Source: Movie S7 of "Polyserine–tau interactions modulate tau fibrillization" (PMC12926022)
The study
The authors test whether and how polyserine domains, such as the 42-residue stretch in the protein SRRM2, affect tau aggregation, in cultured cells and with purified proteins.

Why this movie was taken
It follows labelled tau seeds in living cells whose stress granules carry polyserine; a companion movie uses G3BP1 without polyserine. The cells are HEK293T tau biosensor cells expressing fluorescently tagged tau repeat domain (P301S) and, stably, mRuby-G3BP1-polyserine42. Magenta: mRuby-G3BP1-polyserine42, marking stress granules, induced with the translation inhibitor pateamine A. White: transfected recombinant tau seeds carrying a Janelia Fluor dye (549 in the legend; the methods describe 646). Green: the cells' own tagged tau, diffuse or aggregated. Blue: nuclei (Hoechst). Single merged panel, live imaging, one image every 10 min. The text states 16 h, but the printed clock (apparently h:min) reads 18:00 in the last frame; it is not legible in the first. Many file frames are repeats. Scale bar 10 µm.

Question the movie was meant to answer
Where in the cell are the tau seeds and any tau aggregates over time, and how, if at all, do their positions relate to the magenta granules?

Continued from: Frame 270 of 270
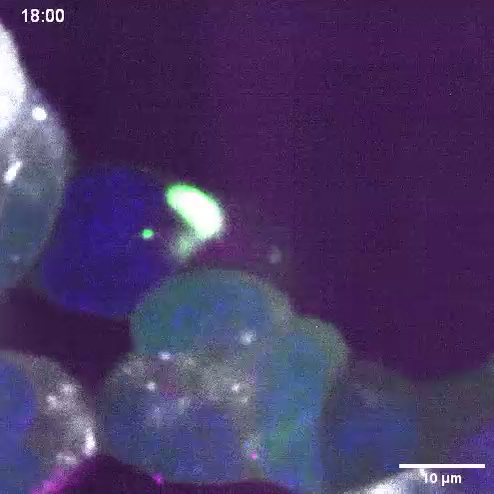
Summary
Transfected seeds should template the cells' soluble P301S tau repeat domain, while pateamine A gathers G3BP1-polyserine into stress granules. Granules rose to about 50 in view by 00:30, then fell to about ten by 03:20, through dissolution or focus. By about 01:10-01:40, seed-bright bodies among the granules of one cell packed into a lobed mass of about 4 µm, with no surplus of biosensor at first. Endogenous tau then built up on it: faintly from about 02:10, clearly by 03:10-03:30, and steeply from 05:00 to 06:30. Over the same period that cell's nucleus lost most of its diffuse tau while a neighbour kept its own, so templating probably used up the soluble pool. Satellites then adhered, lengthening the aggregate to about 10 µm by 07:10. It later reshaped without net growth, as solid tau with little substrate would, and probably shed a small tau-rich, seed-poor focus around 14:20. Seed-rich bodies in other cells clustered and separated without any measurable biosensor surplus or depletion.

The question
The movie answers this partly. Seeds lay in a flooded cell, in mobile cytoplasmic and junctional bodies, and in the core of the main aggregate. That core assembled in granule-rich cytoplasm, mainly between granules rather than clearly inside one (frames 18-25). Granules touched it or its satellites repeatedly, most persistently near frames 38-53. Between 01:10 and 04:00 granules lay within 0.5 µm about three times as often as random placement in nearby cytoplasm would give, though successive images are not independent and crowding could do this. Most tau was added later (frames 75-98), when granules were few and none stayed on the rim. Early contact is therefore supported, but stable attachment or a need for granules is not. Nor is contact specific to polyserine: granules in the companion movie without it also press against a tau aggregate, and earlier work saw G3BP1 granules dock transiently on aggregates that formed independently (PMC9934293). Saturation may hide G3BP1-polyserine in the core, and one convincing aggregate cannot show that polyserine promotes aggregation.

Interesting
1. The host nucleus lost about nine tenths of its diffuse tau between about 04:00 and 07:00 while the aggregate grew beside it. The cytoplasmic aggregate may drain a nuclear pool that exchanges with the cytoplasm. I am confident of the loss, less so of the route. Blocking nuclear transport, or photoactivating nuclear tau and following it, would test this.

2. Biosensor-rich tau stayed thickest on the side facing the nucleus in most images from 05:30, with seed signal concentrated elsewhere, and the late focus over or beside the nucleus held almost no seed. Growth may be polarised by tau supply, fibril ends or an adhering satellite. The focus could be shed rim or secondary seeding; nuclear aggregates free of added seeds are known in these cells (PMC12934672). Confidence is moderate, because saturation and tilt could distort the rim. Unsaturated 3D imaging and pulse-labelled tau would locate new addition.

3. Heavy seed load did not predict conversion: neither the flooded cell nor the large seed clusters in other cells showed a comparable tau rim or depletion. Their seeds may be trapped in vesicles, or the flooded cell's biosensor level may be low. Confidence in the contrast is fairly high, in the cause low. Galectin-3 and endolysosomal markers, with separate seed and biosensor channels, would distinguish trapping from low expression.

